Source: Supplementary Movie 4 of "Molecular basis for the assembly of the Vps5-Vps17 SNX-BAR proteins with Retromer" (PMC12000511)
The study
The authors study how the yeast Retromer complex and the sorting nexins Vps5-Vps17 (SNX-BAR) come together, in solution, on synthetic membranes and in cells.

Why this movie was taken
It is a cell-free assay. A supported membrane tube (lipids with 5% PI3P) on glass is incubated with purified S. cerevisiae proteins, 25 nM SNX-BAR-GFP and 50 nM Retromer-mRuby, plus 300 µM RT-D3, a cyclic peptide that binds the Vps29 subunit of Retromer. The companion movie uses a scrambled peptide. The supplement's file list gives RT-D3 for this movie, but the main text cites the two movies in the opposite order, so the peptide is not fully certain. Spinning-disc confocal. Strips, left to right, judged from their colours: SNX-BAR-GFP (green), Retromer-mRuby (red), lipid tracer Cy5.5-PE (cyan), and what looks like a green-red merge. One frame per 10 s, 0 to 600 s (printed clock). Scale bar 2 µm.

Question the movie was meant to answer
With this peptide present, how do the two protein signals and the lipid signal along the tube behave over 10 min?

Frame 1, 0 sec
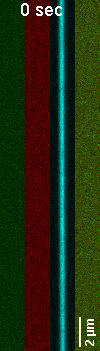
This is a rebuilt piece of endosomal sorting machinery: a lipid tube on glass, 5% of its lipid PI3P, bathed in yeast coat proteins. In cells, Vps5-Vps17 recognises endosomal membrane through PX domains that bind PI3P and BAR domains that favour curved surfaces. Retromer (Vps26-Vps35-Vps29) joins it, and together they form a coat that shapes tubules carrying cargo receptors back toward the Golgi. From other work, these coats tend to start at scattered sites and spread along the tube, constricting it. Here SNX-BAR-GFP and Retromer-mRuby report where each protein sits, and Cy5.5-PE reports local membrane amount, so a dip in lipid beneath a protein patch would suggest narrowing. The added peptide, listed as RT-D3 though not certain, binds Vps29. It might therefore block a contact used in Retromer's recruitment or assembly, while SNX-BAR could still bind lipid by itself.

At time zero the membrane is essentially bare. Cy5.5-PE forms a continuous line of nearly even intensity, indicating an intact tube without obvious constrictions. SNX-BAR-GFP and Retromer-mRuby show only diffuse, grainy signal with no line or spots matching the tube, so any bound protein is below detection and no coat has visibly nucleated.

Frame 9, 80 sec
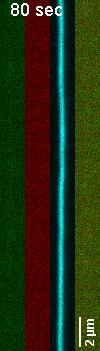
No coat has started in the first 80 s, but Vps5-Vps17 is beginning to reach the membrane. Averaged along the tube, SNX-BAR-GFP rises above its starting level from about 50–60 s, and by 80 s there is a trace far too faint to show as a line in single frames. The diffuse SNX-BAR-GFP signal beside the tube starts to climb at about 60 s as well, so the lag probably reflects protein arriving in the chamber more than a barrier to binding. The companion movie has a similar SNX-BAR lag, which argues against this peptide as its cause. Retromer-mRuby shows no excess on the tube yet.

The membrane moved just before this. At 40–50 s the straight tube bows by roughly 0.1 µm along its upper-middle stretch and Cy5.5-PE brightens by about a tenth along its whole length. A flow or focus change as sample enters is the likeliest cause; sparse binding altering membrane tension is unsupported. Cy5.5-PE shows no local dip, so nothing points to constriction.

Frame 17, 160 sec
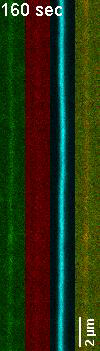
Vps5-Vps17 is now accumulating on the tube, ending the lag. SNX-BAR-GFP becomes visible as a faint line at about 110–120 s and has roughly tripled between 80 and 160 s. It appears along the whole length at once, about a third denser in a lower-middle stretch of nearly 3 µm. Cy5.5-PE is no brighter there, so extra membrane does not explain the denser patch; local curvature, PI3P or an early cluster might.

Retromer follows. Retromer-mRuby has a weak excess of its own on the tube from about 120 s, trailing SNX-BAR by some 30 s. That order fits Retromer docking onto membrane-bound Vps5-Vps17, and the delay makes simple GFP bleed-through less likely, though not excluded. The peptide therefore does not seem to exclude Retromer entirely.

Cy5.5-PE shows no dip under the denser patch. In the companion movie, separate domains rich in both proteins are already visible at 160 s; here neither protein has condensed that way.

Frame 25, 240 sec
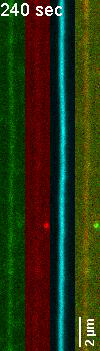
Vps5-Vps17 keeps loading along the whole tube, with SNX-BAR-GFP up by nearly half between 160 and 240 s. The lower-middle stretch stays about a third denser but does not spread or sharpen into a domain, so binding is growing nearly in proportion everywhere. This favours dimers adding to PI3P along the membrane over growth of a few dense coats.

Retromer rises with it: Retromer-mRuby on the tube increases by about half, remains fainter than SNX-BAR, and is also richer in the lower-middle stretch. Weak co-recruitment is the simplest reading, although some GFP bleed-through could add to it.

A Retromer-mRuby speck appears abruptly at 170 s and stays put about 0.6 µm beside the tube, with little SNX-BAR-GFP and no visible lipid. It is probably a protein aggregate stuck to the glass, not coat nucleation.

Cy5.5-PE shows no local dip. In the companion movie, lipid is already dimming beneath protein domains by 200–240 s, so such constriction should be visible here if it occurred.

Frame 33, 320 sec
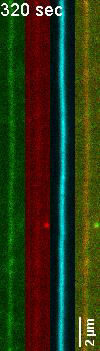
Vps5-Vps17 is still loading steadily: SNX-BAR-GFP on the tube gains about another 30% between 240 and 320 s. Its denser sites are not shifting from moment to moment. The same places, above all the lower-middle stretch, stay brighter throughout the interval, while the fine flicker over them is noise. Bound dimers therefore seem to be retained, or replaced, at favoured sites that fill along with the rest of the tube without breaking away as dense coat domains.

Retromer climbs in parallel, by about a third, as a faint line along the whole tube and not only its upper half. Its rise alongside SNX-BAR fits Retromer joining membrane-bound Vps5-Vps17 despite the peptide, which argues against a complete block; bleed-through from GFP could still supply part of it. The speck beside the tube flickers without fading.

Cy5.5-PE stays continuous with no local dip, so neither protein is visibly constricting the membrane.

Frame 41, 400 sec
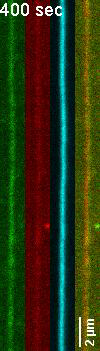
Vps5-Vps17 loading continues, without a plateau. SNX-BAR-GFP gains about a sixth between 320 and 400 s, at a rate only slightly below that of the previous minutes. Free PI3P sites therefore appear to remain, and binding still exceeds release. The lower-middle stretch stays roughly 25–30% denser but doesn't spread, so protein is added broadly and not at the edge of a growing coat.

Retromer-mRuby also rises, by about a third, keeping pace with or slightly outpacing SNX-BAR. Its excess over background remains smaller than SNX-BAR's, but the two labels are not calibrated, so this doesn't give a ratio of molecules. Some Retromer is probably joining the membrane layer. If it is, the missing step would be the packing of both proteins into dense domains, which the Vps29-binding peptide could impair.

Cy5.5-PE shows no lasting dip, so the tube remains visibly unconstricted.

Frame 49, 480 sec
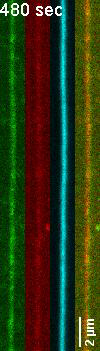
The protein layer is still growing, so the system has not reached a steady state. SNX-BAR-GFP gains roughly another tenth between 400 and 480 s all along the tube, and Retromer-mRuby rises by a similar fraction. The same sites remain denser in both channels, above all the lower-middle stretch, and they persist instead of coming and going. Vps5-Vps17 and probably Retromer are thus accumulating together at favoured places, but without sharp edges or bare gaps between them. The movie cannot tell whether individual molecules stay or exchange; in other work, assembled SNX-BAR–Retromer coats do not exchange SNX-BARs with the solution (PMC13043683).

A brighter Retromer grain that coincides with a SNX-BAR grain at 470 s is gone by 480 s, and a single-frame flash cannot be told from noise or a passing particle.

Cy5.5-PE stays continuous and shows no lasting dip, consistent with a layer too loosely organised to narrow the membrane detectably.

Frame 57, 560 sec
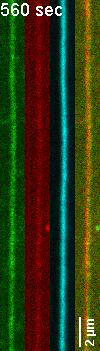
Vps5-Vps17 continues to accumulate slowly, with SNX-BAR-GFP up by about a tenth between 480 and 560 s. The lower-middle stretch stays distinct: over nearly 3 µm it carries about 30% more SNX-BAR than the upper tube, and Retromer-mRuby is enriched there by about the same amount. It is therefore a lasting site of richer binding, perhaps with slightly more accessible PI3P or a favourable curvature, or a weak cluster of both proteins. It doesn't spread or separate from its neighbours, so it has not become a visible coat domain.

Retromer-mRuby on the rest of the tube rises little, if at all beyond its frame-to-frame wavering.

Cy5.5-PE remains continuous and is not dimmer beneath the denser stretch than before, so the extra protein there is not constricting the membrane visibly. The whole tube's lipid signal falls by a few percent, which fits bleaching at least as well as a slight, even narrowing.

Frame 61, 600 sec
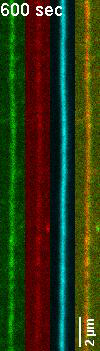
The assay ends with Vps5-Vps17 as a continuous layer on an intact tube, with no dense coat domains. From 560 to 600 s neither SNX-BAR-GFP nor Retromer-mRuby gains beyond its scatter, but the interval is too short to establish a plateau. The lower-middle stretch remains nearly a third richer in both proteins and still has not spread.

Over the whole movie, SNX-BAR reached about four fifths of its final level by 400 s and added the rest more slowly. Retromer followed some 30 s behind at first and then rose in parallel, so weak recruitment is probable, with GFP bleed-through not ruled out.

Cy5.5-PE never developed a lasting local dip. In the companion movie both proteins gather into separate domains and lipid beneath them falls to about half or less, so the assay can form and reveal constricting coats. What is missing here is that condensation, and not membrane binding as such. This fits a peptide that weakens Retromer's Vps29 contact.

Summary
Vps5-Vps17 binds PI3P through PX domains and curved membrane through BAR domains. Retromer joins it, and in other work the coat narrows the tube beneath it (PMC13043683). Here the tube started bare. SNX-BAR-GFP rose from about 60 s, became a visible line at 110–120 s along the whole length, and kept increasing: it had about four fifths of its final signal by 400 s and was still gaining after 480 s, with no clear plateau. Retromer-mRuby appeared from about 120 s, some 30 s behind, and then rose in parallel as a faint line. A lower-middle stretch of nearly 3 µm stayed about 30% richer in both proteins throughout but never spread or sharpened. Cy5.5-PE showed no lasting local dip, so the tube never visibly constricted. The proteins therefore formed a continuous layer without condensing into the dense domains that squeeze membrane.

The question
With this peptide, SNX-BAR accumulates slowly and nearly evenly (compare 80, 160, 320 and 600 s), Retromer follows weakly, and lipid stays continuous. The companion movie differs in kind: by 160 s both proteins gather in separate domains, and lipid beneath them later falls to about half or less of its early value. SNX-BAR begins to load at a similar time in both, so the contrast lies in organisation more than in initial binding. This fits RT-D3 weakening a Vps29 contact needed for coat assembly. The authors' reply to reviewers says the two movies had been mislabelled and were corrected, which supports RT-D3 here, as the file list states. Limits remain: one tube per condition, protein amounts that are not calibrated between movies, and possible GFP bleed-through into the weak Retromer line.

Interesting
1. SNX-BAR binds the tube without visible constriction, so membrane binding and coat condensation look separable. In other work Retromer adds driving force to constriction, and SNX-BARs at higher concentration can build a scaffold alone (PMC13043683). In a further movie of this study, 100 nM SNX-BAR with peptide does make the lipid of both tubes uneven, so the block here probably acts on Retromer's contribution at low SNX-BAR. Confidence is moderate. Titrating SNX-BAR and Retromer with each peptide, on tubes of known radius, would test it.

2. Retromer trails SNX-BAR by about 30 s here, whereas in the companion the two rise together. The peptide may slow Retromer docking onto bound SNX-BAR without abolishing it. Confidence is low to moderate, because the Retromer signal is weak. SNX-BAR-GFP alone as a bleed-through control, and several tubes per peptide, would settle it.

3. The denser lower-middle stretch appears early, lasts to the end, and shows no excess or loss of lipid. A local difference in PI3P or curvature could make it; a weak cluster that cannot grow is the alternative. The pattern is fairly certain, its cause is not. Washing the protein off and rebinding it would show whether the site belongs to the membrane.

4. The tube bowed and its lipid signal rose by about a tenth at 40–50 s, just before protein arrived. Flow or refocusing as sample entered is likeliest. Buffer-only injection would be the control.

